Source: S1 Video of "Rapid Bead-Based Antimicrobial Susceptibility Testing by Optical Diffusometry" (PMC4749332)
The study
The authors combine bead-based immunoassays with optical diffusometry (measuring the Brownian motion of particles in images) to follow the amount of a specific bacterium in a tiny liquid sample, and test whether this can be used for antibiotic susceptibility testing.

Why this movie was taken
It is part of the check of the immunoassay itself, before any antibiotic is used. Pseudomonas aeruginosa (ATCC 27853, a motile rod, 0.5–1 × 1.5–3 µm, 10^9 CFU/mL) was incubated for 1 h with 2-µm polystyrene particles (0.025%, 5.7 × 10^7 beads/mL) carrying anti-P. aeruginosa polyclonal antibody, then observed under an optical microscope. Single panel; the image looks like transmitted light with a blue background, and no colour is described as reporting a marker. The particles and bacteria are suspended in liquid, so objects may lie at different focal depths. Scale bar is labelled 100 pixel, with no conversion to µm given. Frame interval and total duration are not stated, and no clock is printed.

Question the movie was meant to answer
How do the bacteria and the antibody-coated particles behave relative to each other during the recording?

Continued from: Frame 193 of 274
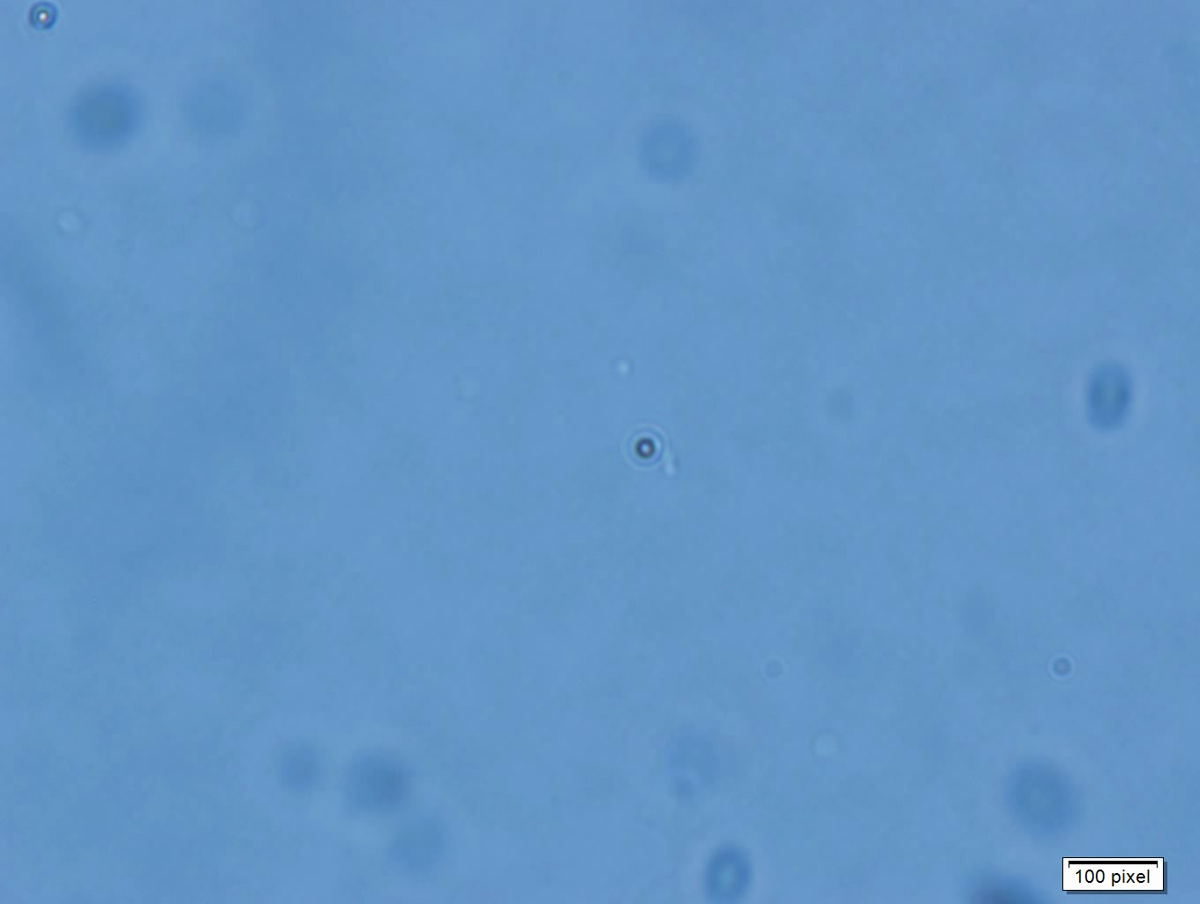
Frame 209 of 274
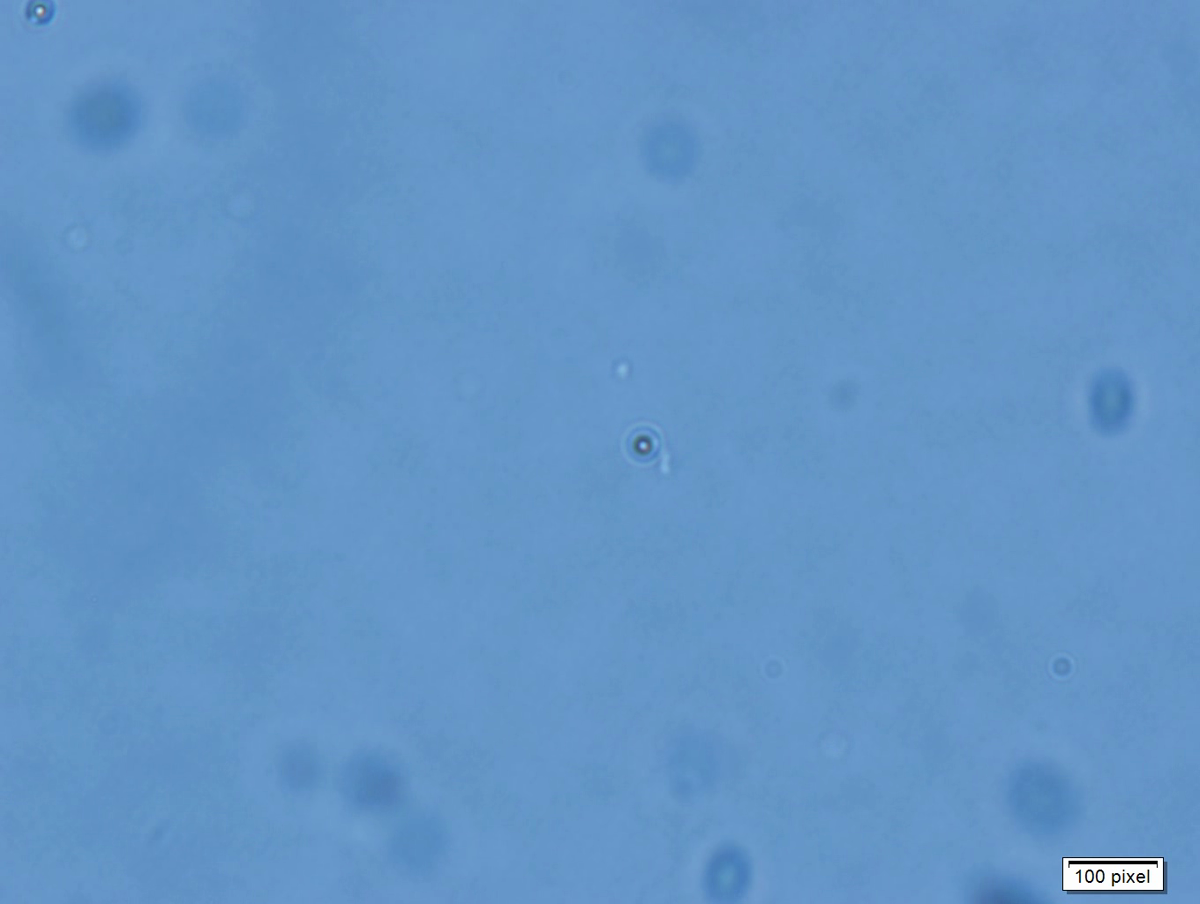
The same swimmer probably reverses once more: it runs up through the open liquid, turns within an image or two, and swims back out toward the lower edge at about two bead diameters per image. Such repeated back-and-forth runs spread a cell widely without any tumbling. A second cell enters from the top and swims past the upper bead, passing beneath it and out of view beyond. Neither is caught.

The antibody contact still holds the probable rod, which stays on the same side of its bead and tips back toward upright, becoming slightly clearer. The bead moves a small fraction of its diameter away from the rod's side, pauses, then largely retraces its path. Such a reversal suits diffusion of the bound pair better than a steadily pushing flagellum. The probable free cell nearby makes little net progress and does not bind.

The far-side bead looks slightly shorter and its bright centre clearer, which suggests a change in depth. Off-axis blur could contribute to its elongation, so an attached cell is not established. No new capture is visible.

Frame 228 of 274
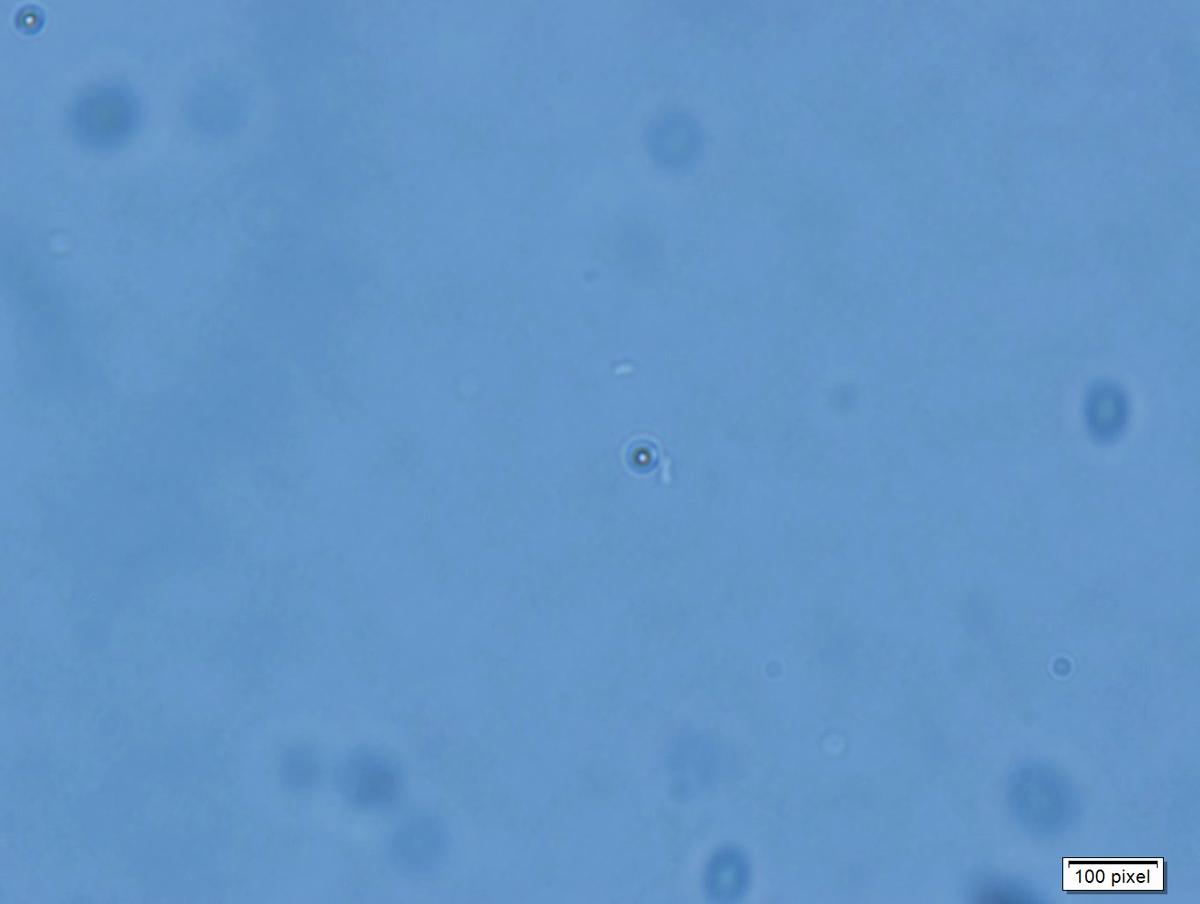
The probable free cell near the captured pair shows its rod shape most clearly here. Its round spot lengthens into a short slanted body around mid-interval and lies nearly sideways by the end, while its centre hardly moves. Rotational diffusion turning a rod from end-on to side-on explains this well. Turning in place is not swimming, and the cell still does not touch the bead.

Its neighbours do swim. One faint rod runs down the open liquid from the top and ends compact and dark, probably tilted end-on, and another crosses sideways toward the space between the upper bead and the free cell. Motile and non-swimming cells therefore coexist in this drop.

The antibody contact keeps the probable rod on the same side of its bead, almost upright, as the pair travels just over half a bead diameter, mostly late. The free cell does not follow, so local flow is a poor explanation for this step. The corner and far-side beads shift partly the same way, but the upper bead goes the opposite way, as independent diffusion allows. No new capture is visible.

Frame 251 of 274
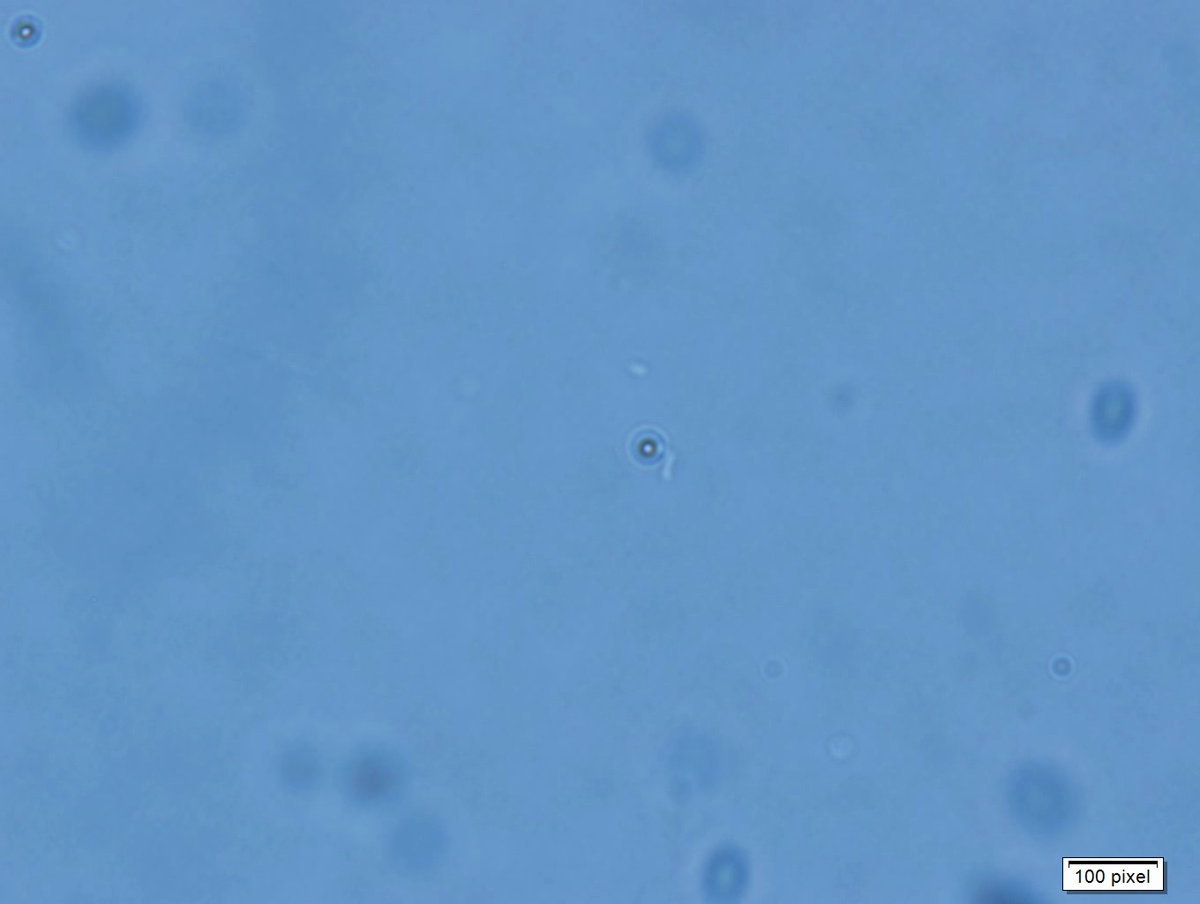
A swimmer enters from the top, passes across the upper bead, slows about five bead diameters beyond its centre, then turns back over the bead toward the top. It probably crosses at another depth, and the antibody-coated surface does not hold it. Early on, the cell that had been crossing sideways is lost from view between the upper bead and the free cell.

The antibody contact on the captured pair has held: the probable rod stays on the same side of its bead while its outer end swings from nearly upright back beneath the bead. The pair creeps slightly toward the rod's side, then takes most of its half-diameter displacement in a late step toward the probable free cell. The rod's swing is small and changes direction again, so thermal turning of the complex remains enough to explain it.

The probable free cell keeps its rod shape and turns from sideways to a slant while drifting almost half a bead diameter, mainly early. The gap to the bead remains open. The corner bead moves roughly opposite to the pair, and the small dark spot wanders out and returns, as independent diffusion predicts. No new capture is visible.

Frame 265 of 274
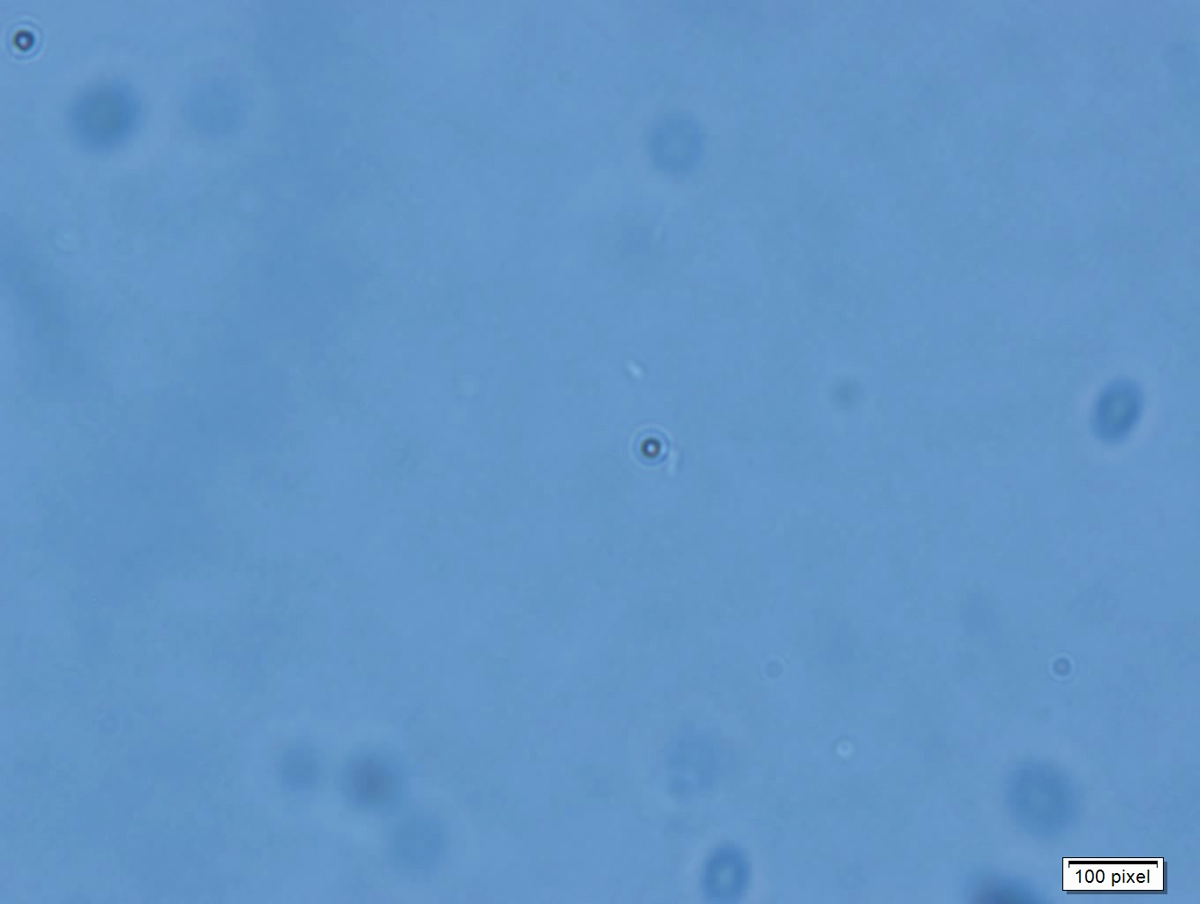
Two cells swim through the open liquid beneath the captured pair. One runs nearly straight for almost 20 bead diameters at over two diameters per image, while the other crosses the other way at about half that speed. They pass without joining a bead.

The antibody contact holds the probable rod through a quiet spell: the bead shifts by less than a fifth of its diameter, and the cell stays on the same side, near upright. It ends fainter, as it has before when probably tilting out of focus. The probable free cell turns to a steeper slant with little net drift and does not bind, as rotational diffusion would produce.

The far-side bead's elongated outline rocks back and forth while hardly travelling. Fixed off-axis blur should not change angle this way; a bead carrying a cell, or two joined beads, now seems more plausible, though depth changes could still distort it.

The corner bead moves about a third of its diameter, and its centre dims. A small dark body above the free cell sharpens and then fades nearly in place, probably crossing the focal plane. No new capture is visible.

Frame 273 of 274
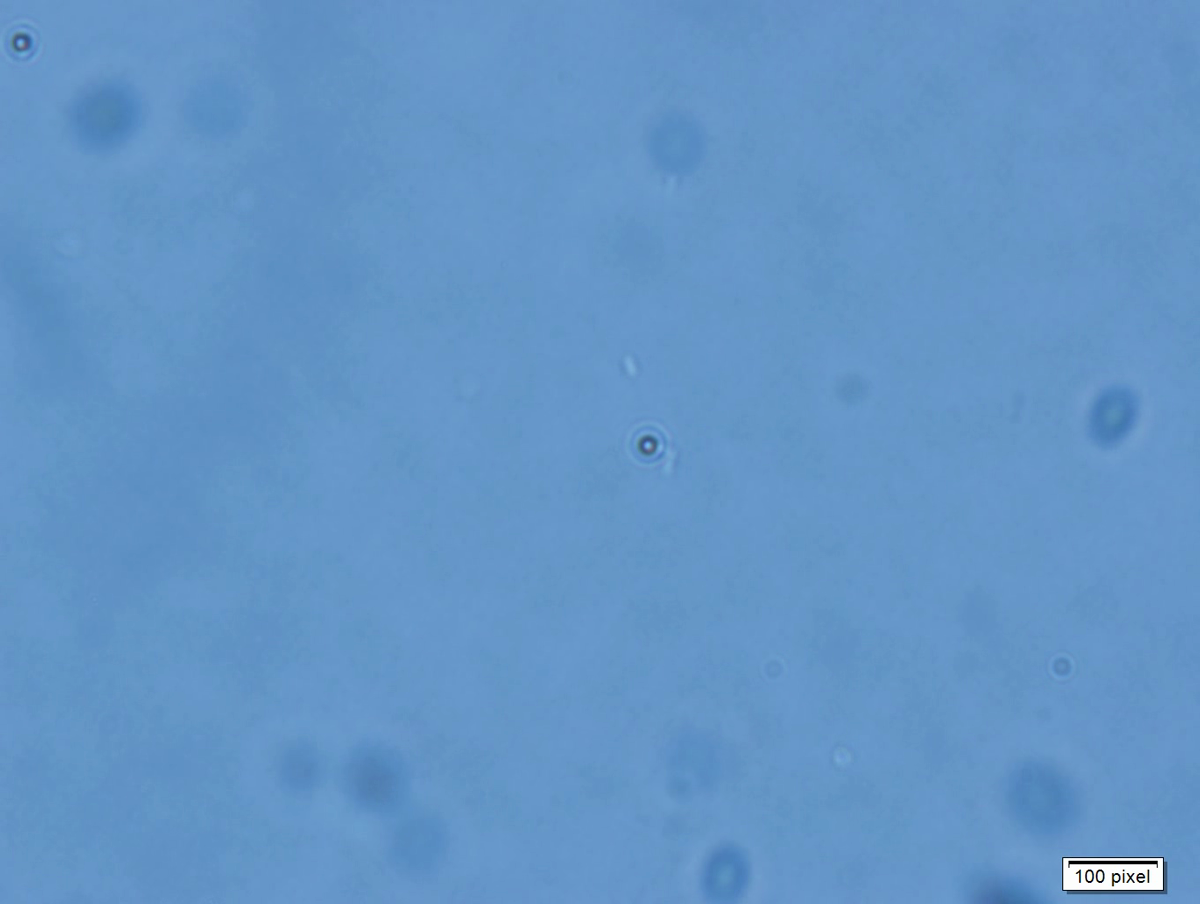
The antibody contact lasts to the end of the recording: the probable rod remains on the same side of its bead, slightly clearer, while the pair shifts by about a fifth of a bead diameter. The capture was already in place at the start, so the movie shows its persistence, not its formation. The probable free cell turns closer to upright, drifts slightly and stays unbound.

Other cells still swim. The long run beneath the captured pair carries on for a few more images. Near the far-side bead a slanted rod appears and then advances almost two bead diameters toward it in one image. Another slender body below the upper bead moves up, back and up again by one or two bead diameters, probably one cell reversing repeatedly, and is last seen upright at that bead's edge. The recording ends too soon to tell whether either is captured, and overlap at another depth would look the same.

The far-side bead steps about a third of a bead diameter while still elongated, leaving an attached cell or second bead possible.

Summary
Antibodies on each bead grip antigens on the *P. aeruginosa* surface, while water molecules jostle bead and cell together. A captured rod adds drag and should slow the bead, but no slowing shows here: the pair's random steps are about as large as those of the upper bead, whose own load is unknown.

No clock is printed, so times are frame numbers. At frame 1 one in-focus bead already has a probable rod at its edge. The two stay together through frame 273, ending nearly two bead diameters from the start. The rod swings through about 50 degrees, fades (about 77–109) and clears again (by 133). Its axis and its place on the bead turn together, so thermal rotation of the whole complex is enough; no sustained spin or run indicates flagellar drive.

More than a dozen faint swimming runs cross the field, mostly one to three bead diameters per image against about a tenth for bead jitter, and several reverse (near 16, 169, 187, 198 and 246). A probable free cell near the pair, faint until about 97, is round at 133–193 and rod-shaped from 228, and neither swims nor binds. The beads' steps are uncorrelated, so shared flow adds little.

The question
The movie answers it largely. Bacteria behave in three ways: one is held on its bead throughout (1–273), one drifts and turns freely nearby, and others swim past. Runs cross or skirt the upper bead (11–25, 107–120, 235–251) without stopping there for good, probably at other depths, so passing close does not guarantee binding. Unlike these swimmers, the captured rod never leaves.

The movie does not show a capture forming. The slender body at the upper bead's edge at 273 may only overlap it. Most beads are too defocused to score, and with no uncoated bead or other species for comparison, antibody specificity remains untested here.

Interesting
First, free cells swim while the captured one does not visibly drive its bead. I am confident of the swimming. The captured cell may be dead, non-flagellated or hindered by antibody, or its thrust may be too weak to show above diffusion of the larger complex. Flagellar and viability stains with faster tracking, and a flagellum-less mutant for comparison, would separate these.

Second, the swimmers run and then reverse along nearly the same line, as known for this singly flagellated species (PMC3909247, PMC4817248), while the nearby free cell only diffuses. The population is therefore mixed, at least over this short recording; that cell could be inactive or merely paused. Longer tracks would tell.

Third, the far-side bead is nearly round at frame 1, elongated by 77 and rocking later, while the upper defocused bead stays nearly round. It may carry a cell or be joined to another bead. Confidence is low because of defocus; focal stacks with stained bacteria would decide.

